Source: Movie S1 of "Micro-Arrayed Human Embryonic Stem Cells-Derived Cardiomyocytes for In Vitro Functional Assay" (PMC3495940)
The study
The authors derive cardiomyocytes from the human embryonic stem cell line HES2, dissociate them to single cells and seed them on a soft polyacrylamide hydrogel (about 15 kPa) printed with a 20×20 array of round laminin dots, to build an assay of heart cell viability and function.

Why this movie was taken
It is part of the basic characterisation of the arrayed culture, cited for cells kept about 5 to 7 days on the hydrogel. It is a transmitted-light view (looks like phase contrast) with no fluorescent marker, in one panel. Several round cell-covered spots, designed to be 300 µm wide and 700 µm apart centre to centre, lie on bare hydrogel. Each spot holds a few hundred cells, in more than one layer. No drug treatment is mentioned. It is not stated whether electrical stimulation was on in this clip. Scale bar 250 µm (bottom right). No clock is printed and the frame interval is not given for this file; the paper's motion recordings were generally taken every 50 ms for 5 or 10 s.

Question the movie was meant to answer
What movement, if any, do the cells in the patterned spots show, and how does it compare within a spot and between spots?

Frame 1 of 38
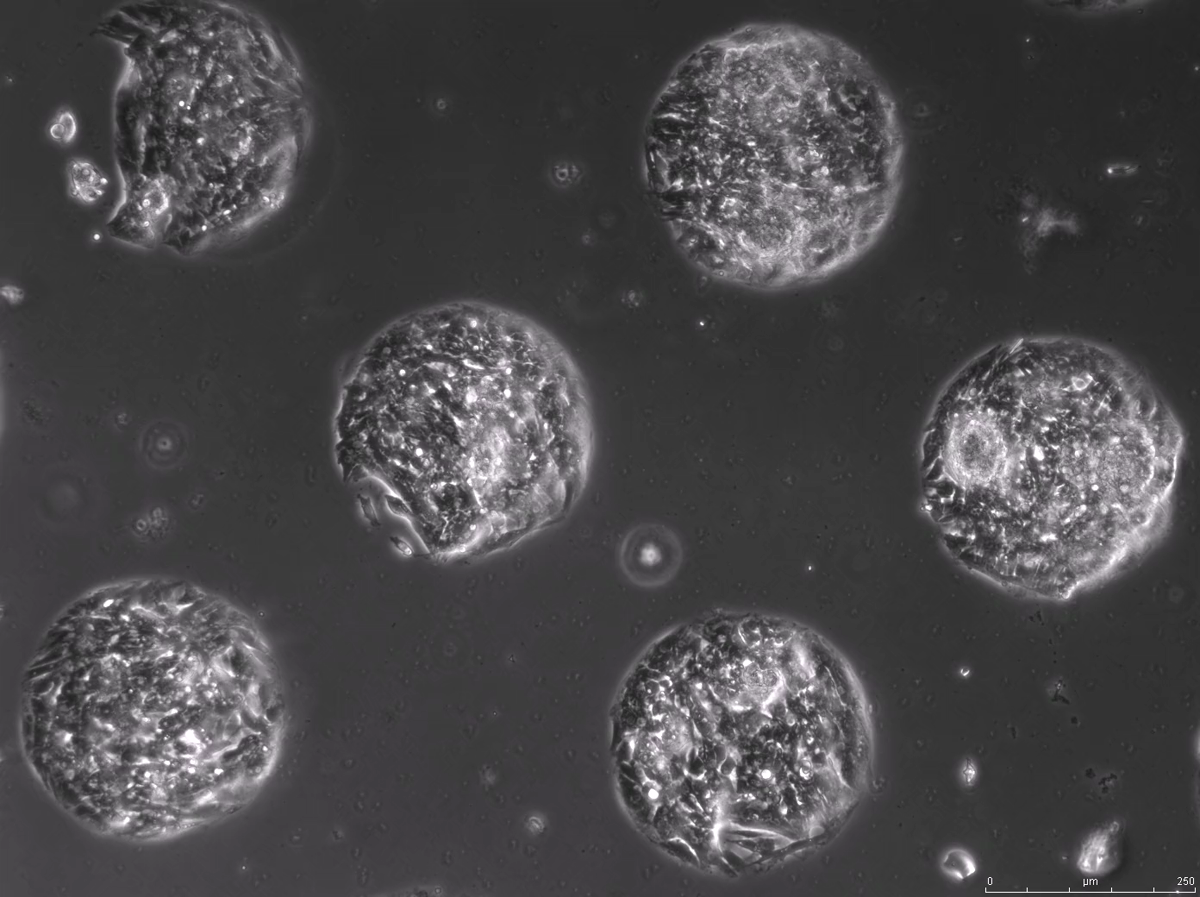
These are islands of human embryonic stem cell-derived cardiomyocytes, held on laminin dots because the bare polyacrylamide around them offers integrins almost nothing to grip. Adhesion follows the print closely: the islands are nearly circular and about 300 µm wide, with only isolated rounded cells or clumps between them. One island has a concave, incomplete margin, where cells probably never covered the dot or have pulled away under their own tension.

In cardiomyocytes generally, a spontaneous or paced action potential opens L-type calcium channels, calcium released from the sarcoplasmic reticulum lets myosin pull on actin, and the cell relaxes as calcium is pumped away. Gap junctions can spread this through an island, while a gel of about 15 kPa, near heart muscle stiffness, yields to the pull. Cell-free gaps should block direct electrical conduction, so each island may keep its own rhythm unless pacing is on. The movie tests this.

Now the islands are densely populated and uneven: elongated cells line several margins, and one island carries a compact, rounded mound, probably multilayered. Phase contrast cannot separate cardiomyocytes from other differentiated cells, and a single frame cannot tell whether any island is contracted, relaxed or quiescent.

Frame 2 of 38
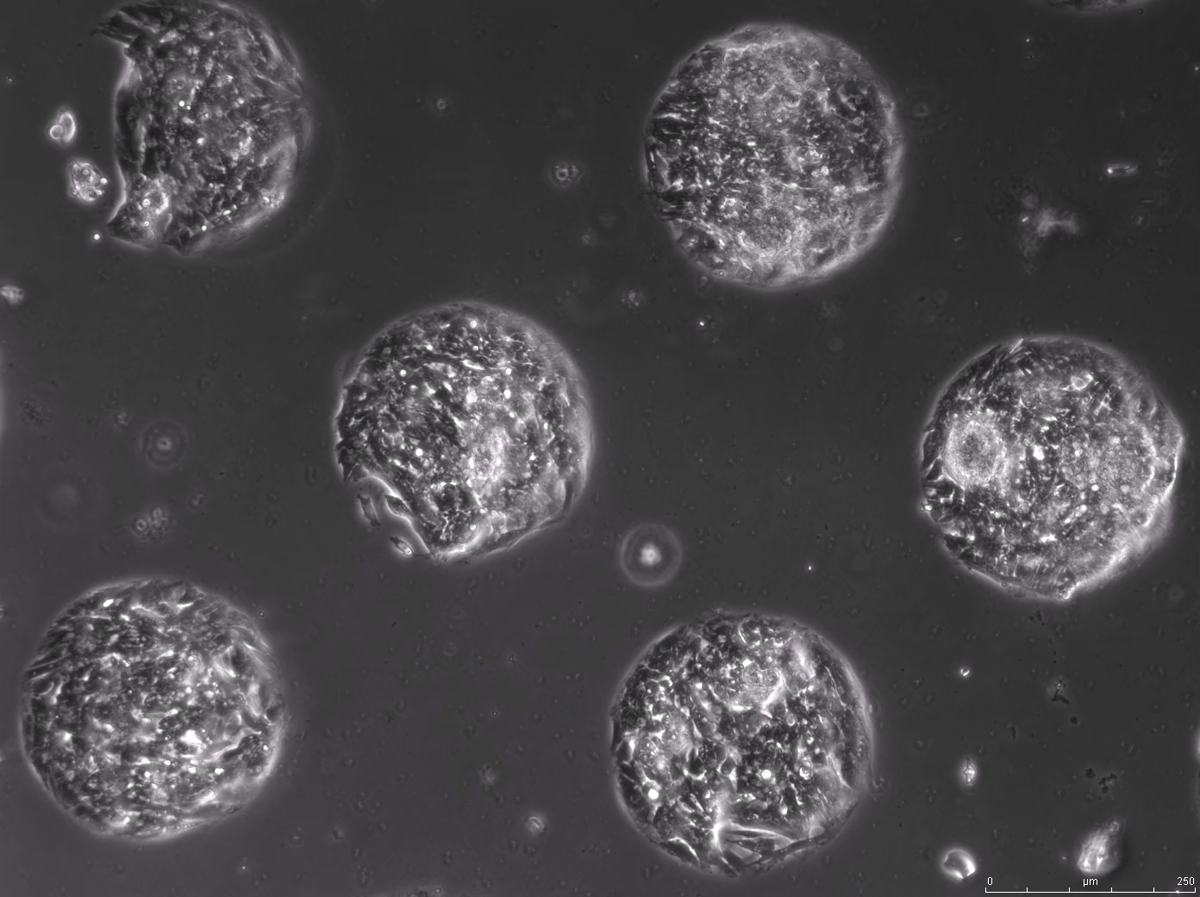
Cardiomyocytes in four of the six islands are already moving, and not all in the same direction. In the right-hand island cells spread outward from the middle by up to about 2 µm, and in the lower-left island they do so more weakly, as expected when calcium is cleared, cross-bridges detach and the strained gel and neighbouring cells recoil. In the central island cells instead draw further inward, so it is probably still shortening. The upper-left island changes only slightly. The upper-right and bottom islands stay still, as do most loose cells on the gel, so neither a stage shift nor a focus change explains the motion.

Islands caught in different phases suggest that they do not share one instantaneous trigger, although unequal delays after a shared pulse could look similar over one step. A pair of rounded cells beside the upper-left island's concave margin also shifts by about a micrometre, so loose cells there may be contractile too. Clusters of such cells beat every 0.75 to 3.9 s in other work (PMC8178324), so this step probably shows only part of a beat.

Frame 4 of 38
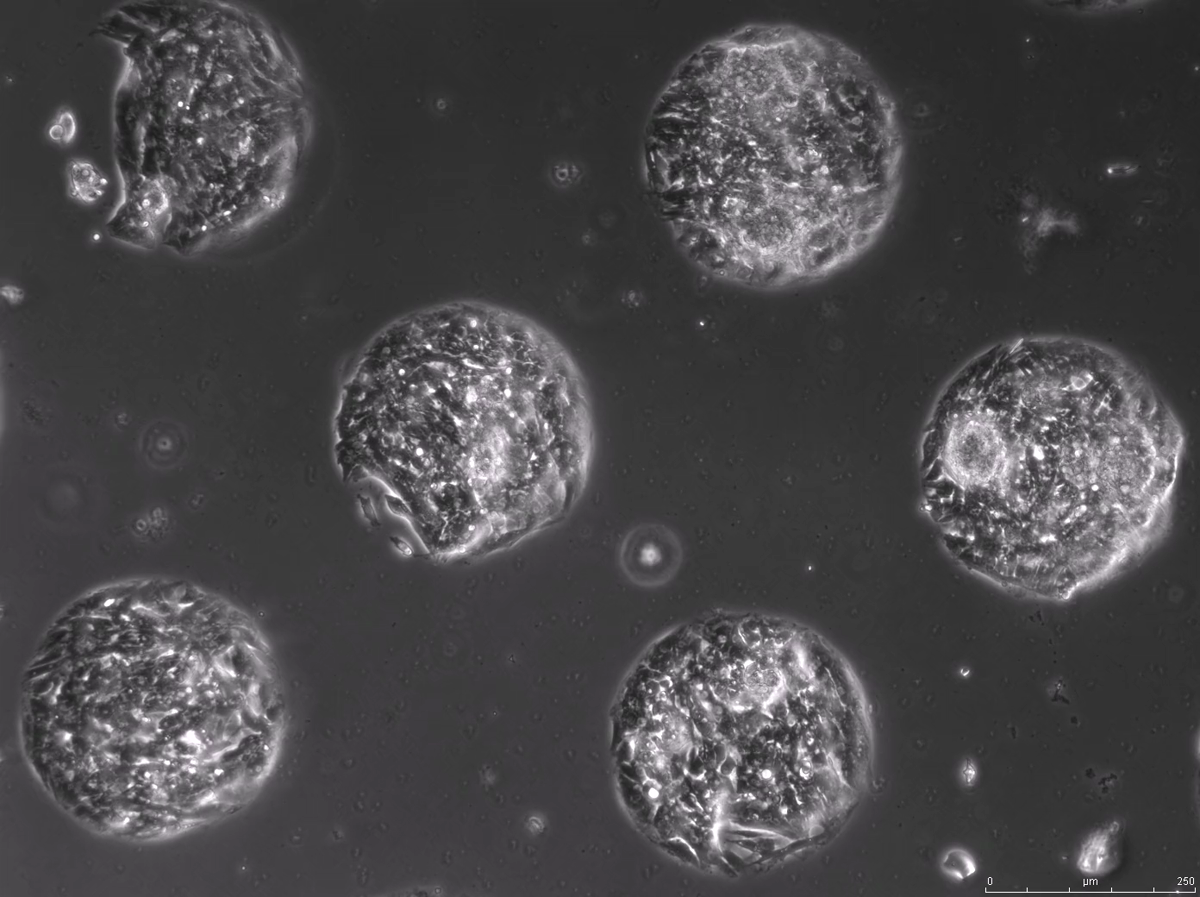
Cardiomyocytes in the upper-right and bottom islands contract in the last step. Cells draw toward the island's middle by up to about 3 µm in the upper-right island and under 2 µm in the bottom one, almost all within one frame, as expected when calcium release engages cross-bridges across a well-coupled island. The upper-right rim is pulled in by nearly 1 µm, so the laminin attachments and the soft gel yield slightly instead of holding the edge fixed.

In the step before, the central, lower-left and upper-left islands relax: their cells move back outward and then settle. The right-hand island rests throughout. Relaxation in three islands just before contraction in two others makes a single simultaneous trigger unlikely, though one beat cannot exclude different delays.

The larger clump beside the upper-left island's concave margin shifts by less than a micrometre, out of step with the rounded pair next to it, while loose cells elsewhere keep their places. That argues against a stage shift and suggests that very small groups here also contract.

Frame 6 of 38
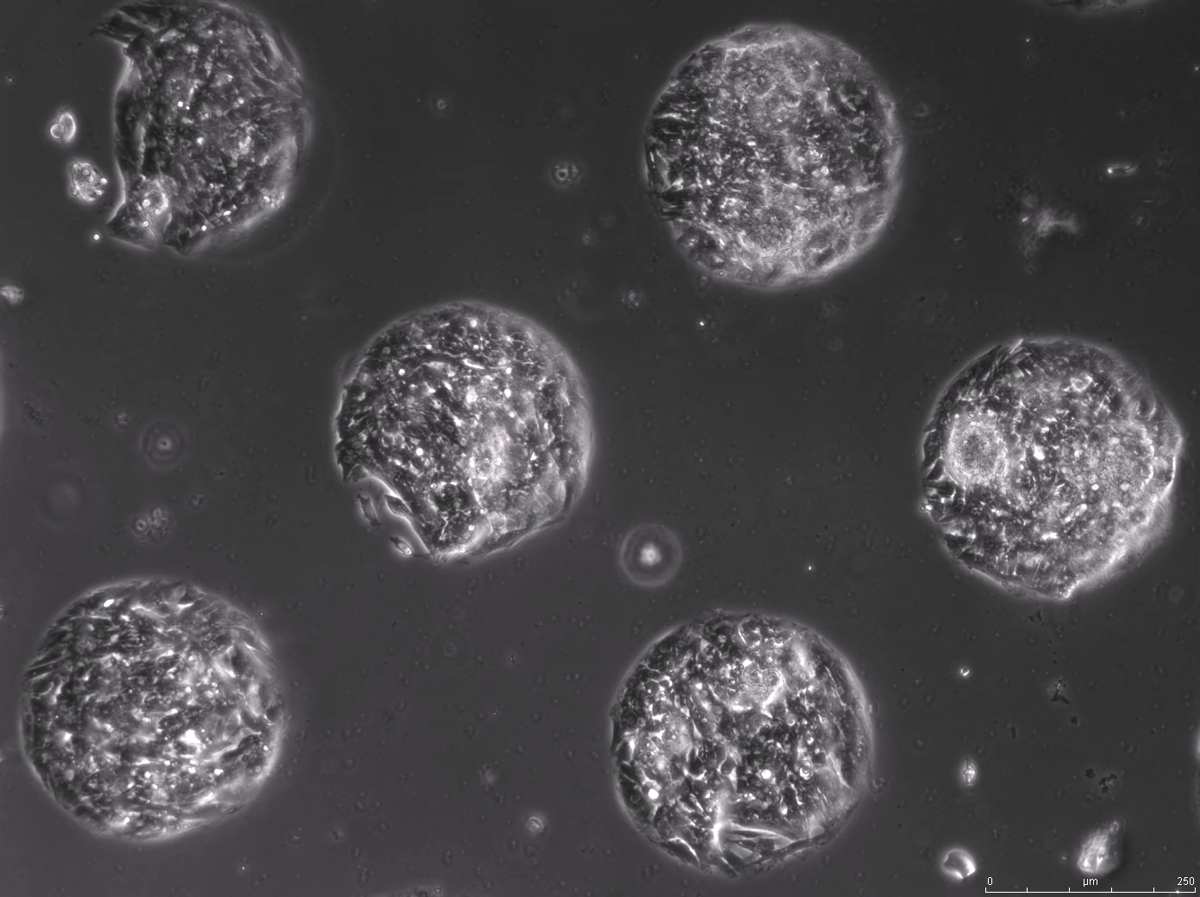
Cardiomyocytes in the right-hand island now contract as those in the upper-right and bottom islands relax. In the first step the upper-right and bottom islands simply hold their shortened form. In the second, their cells move back outward within about one frame, probably as calcium is pumped away and cross-bridges detach, while cells across almost the whole right-hand island draw inward by up to about 3 µm. Its mound is carried toward the middle by roughly 1.5 µm, cells below it move about twice as far, and the rim comes in by about 1 µm. The pull is therefore shared across the island but uneven, through differing cardiomyocyte content, thickness or attachment.

The lower-left island also begins to shorten in the second step. The central and upper-left islands rest.

The upper-right island's hold and return complete a contraction of about two frames, so this is a beat, not a lasting rearrangement. Opposite phases on the two sides of a cell-free gap fit separate rhythms.

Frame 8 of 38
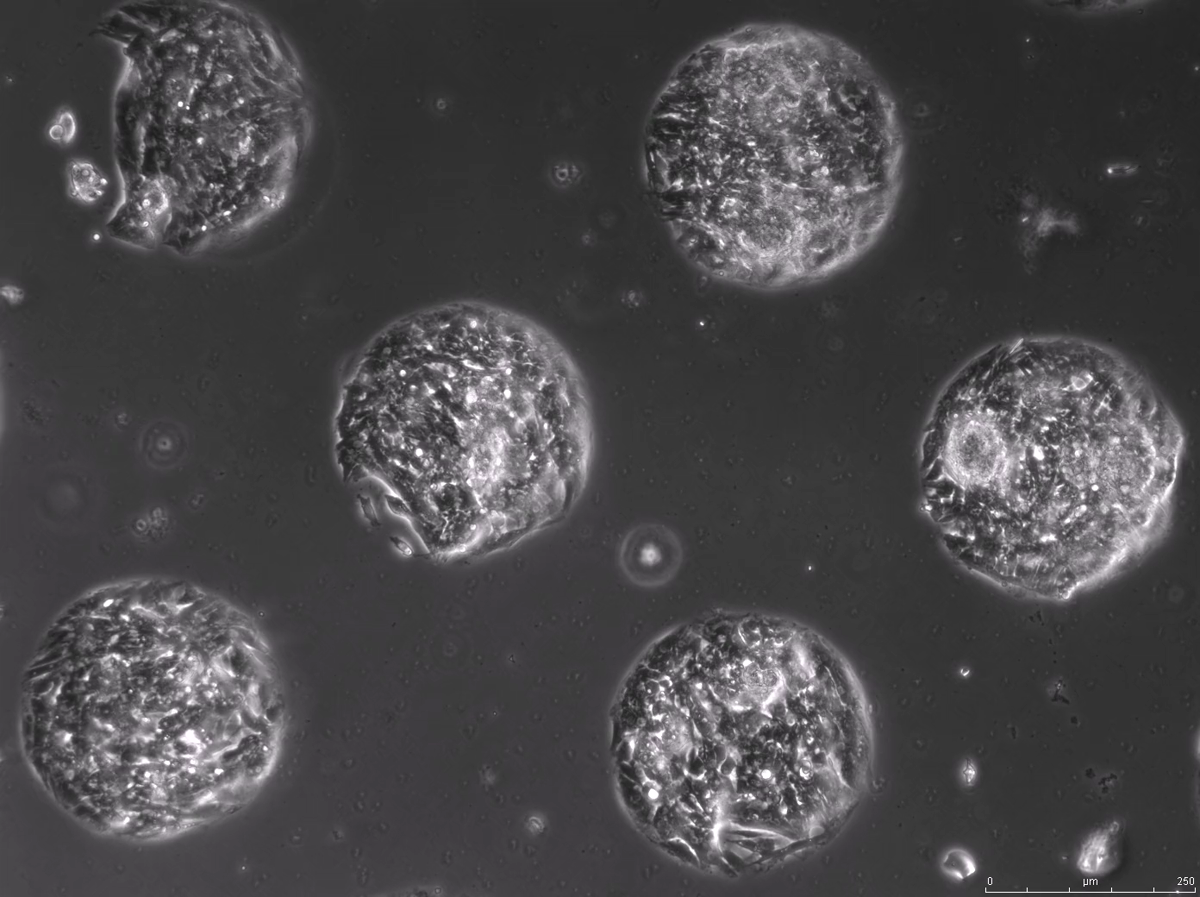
Cardiomyocytes in the right-hand island hold their contraction for one step and then relax, while those in the central island begin to shorten. The right-hand mound and the small cells below it swing back outward and the rim returns, so the mound's narrower, sharper form here is the recoiling state, with cross-bridges detaching and the strained gel and neighbours springing back. The contraction lasted about two frames.

The lower-left island reaches full shortening in the first step and has only begun to let go by the second, so it runs slightly behind the right-hand island. In the second step cells of the central island draw inward by up to about 2 µm. The upper-right island finishes its return and then rests with the bottom and upper-left islands.

Motion in one island or another occurs at each step, so the pauses inside an island are real pauses between or within contractions, not repeated frames. Near-coincidence of the right-hand and lower-left islands, which lie far apart, need not mean coupling.

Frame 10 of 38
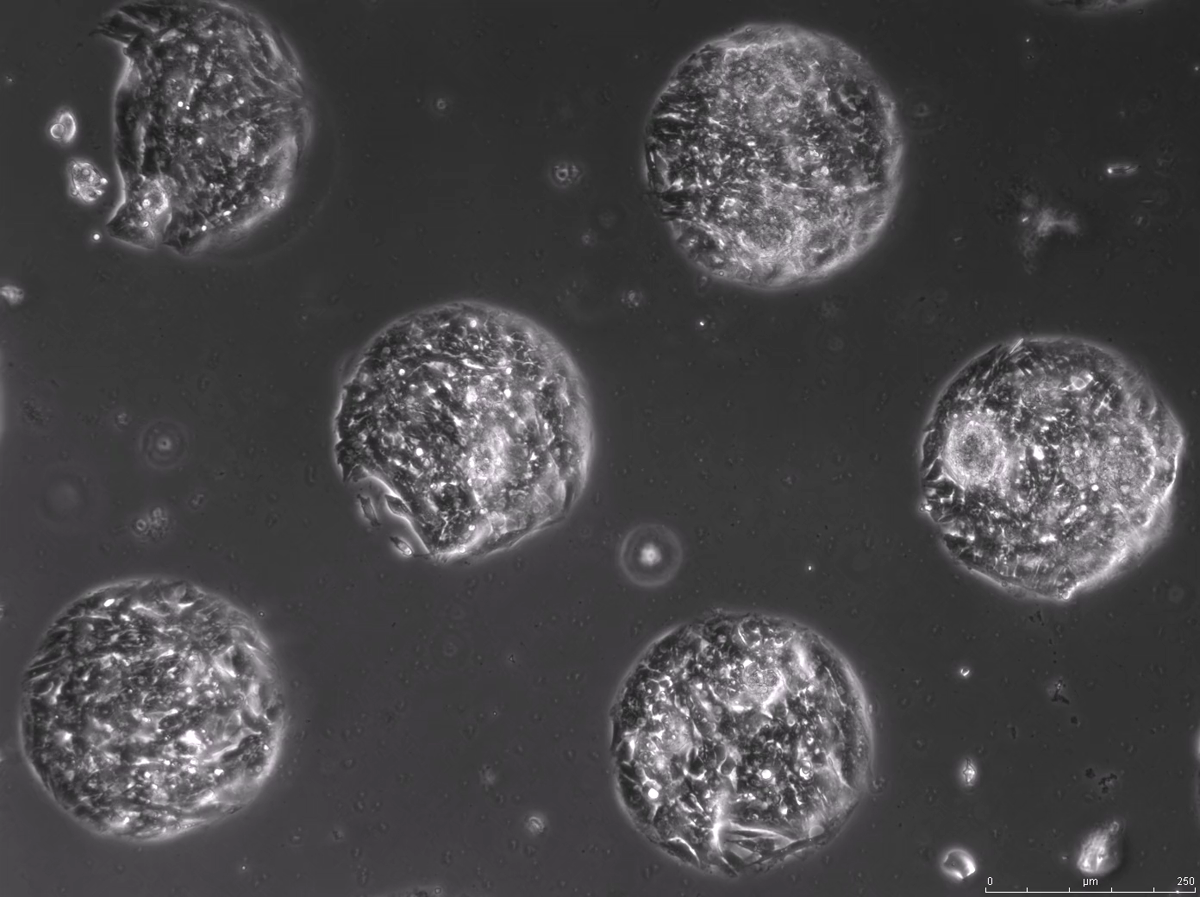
Cardiomyocytes in the central island complete a contraction, and those in the lower-left island complete theirs one step earlier. In the first step the lower-left island's cells move back outward while the central island stays shortened. In the second, the central island's cells return almost fully, as calcium clearance would allow. Its contraction also lasts about two frames, with displacements under 2 µm, weaker than in the right-hand island. The thin cells beside its gap shift slightly with it, so they are at least mechanically attached to the beating tissue.

As the central island relaxes, the bottom island begins to draw inward again, about six frames after its earlier onset. That is the first sign of a repeating rhythm in one island. The rounded pair beside the upper-left island also twitches again, about four frames after its last movement, so this tiny group seems to beat faster than the islands.

The right-hand island settles, and the upper-right and upper-left islands rest. Every island except the upper-left has now shown at least part of a clear contraction and relaxation.

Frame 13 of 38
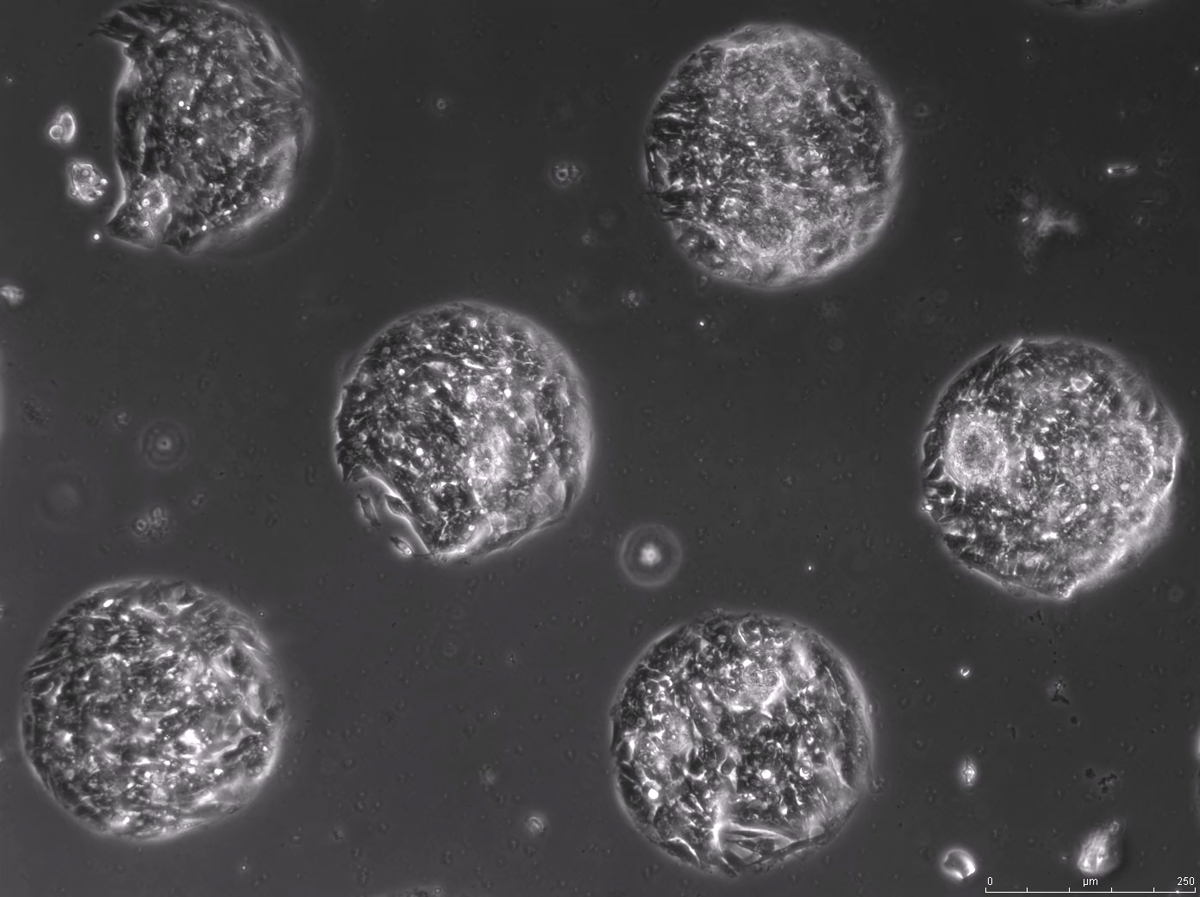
Cardiomyocytes in the upper-right, right-hand and lower-left islands begin second contractions, which establishes rhythmic beating. The upper-right island shortens in the first step, holds, and relaxes in the third, seven frames after its first beat. As it lets go, the right-hand and lower-left islands draw inward together, the right-hand one by up to about 3.5 µm with its rim pulled in by about 1 µm. The bottom island reaches full shortening in the first step and relaxes in the next. Calcium probably rises and falls once per cycle in each.

The upper-left island contracts as well. Its cells move inward over two steps and have partly returned by the third, so this island with the concave margin does contain working cardiomyocytes, though its shortening is weaker and slower.

The central island rests. The bottom island now starts just ahead of the upper-right one, although they started together before, so their rhythms may differ slightly. The same islands return to the same resting form, which argues against remodelling or drift.

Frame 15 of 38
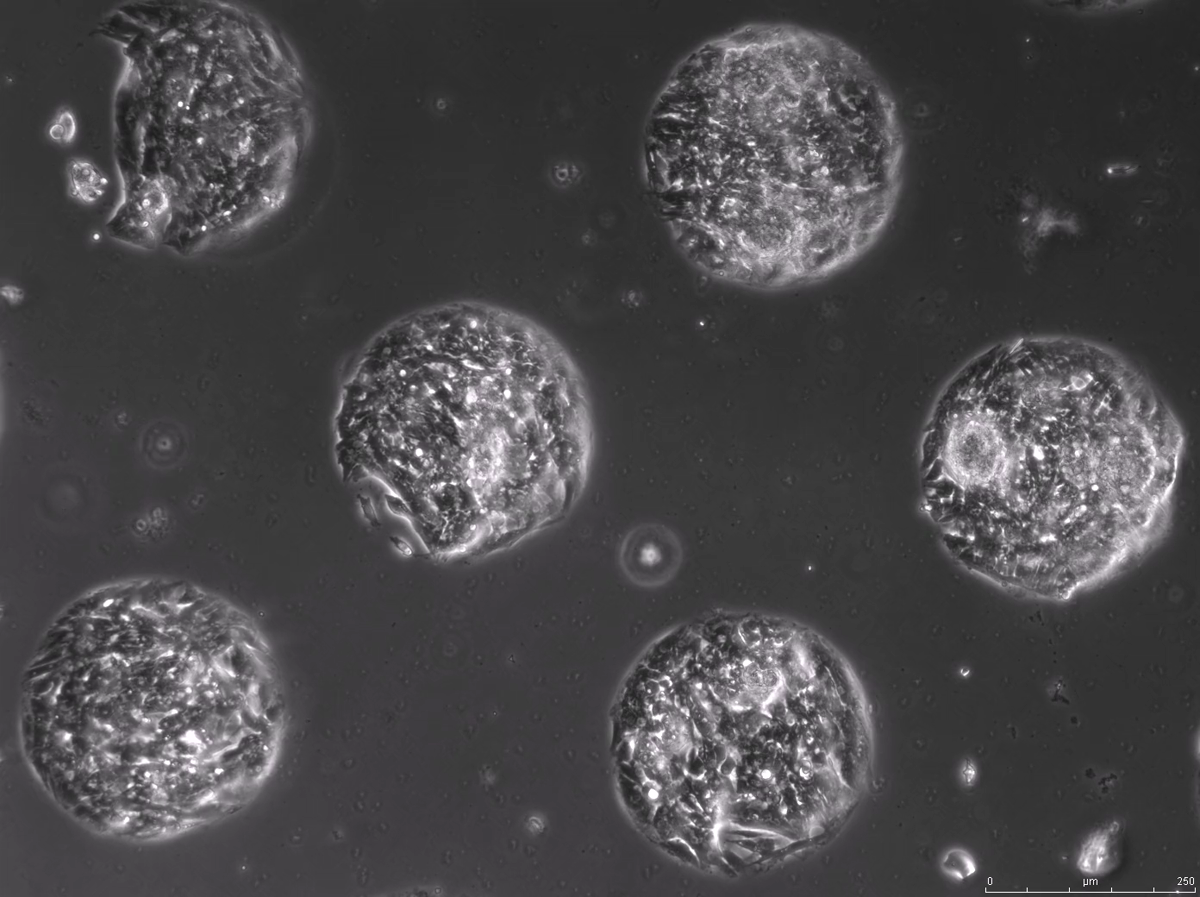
Cardiomyocytes in the central island contract for another time as those in the right-hand island relax. In the first step the central island starts to draw inward, the right-hand island begins to let go, and the upper-left island finishes its return. In the second, the central island reaches full shortening and the right-hand island recoils almost completely, its mound and the small cells below it moving back outward. The lower-left island stays shortened through the first step and has released more than half of its shortening by the second, so it again trails the right-hand island slightly. The fading of its bright clusters belongs to this relaxation.

The upper-right and bottom islands rest. The central island's beats are now six to seven frames apart, close to the spacing in the right-hand and upper-right islands. Similar spacing with different phase fits separate pacemakers of similar intrinsic rate, though a shared trigger with long delays remains possible.

The upper-left island contracted only once while several neighbours contracted twice, so it is probably slower.

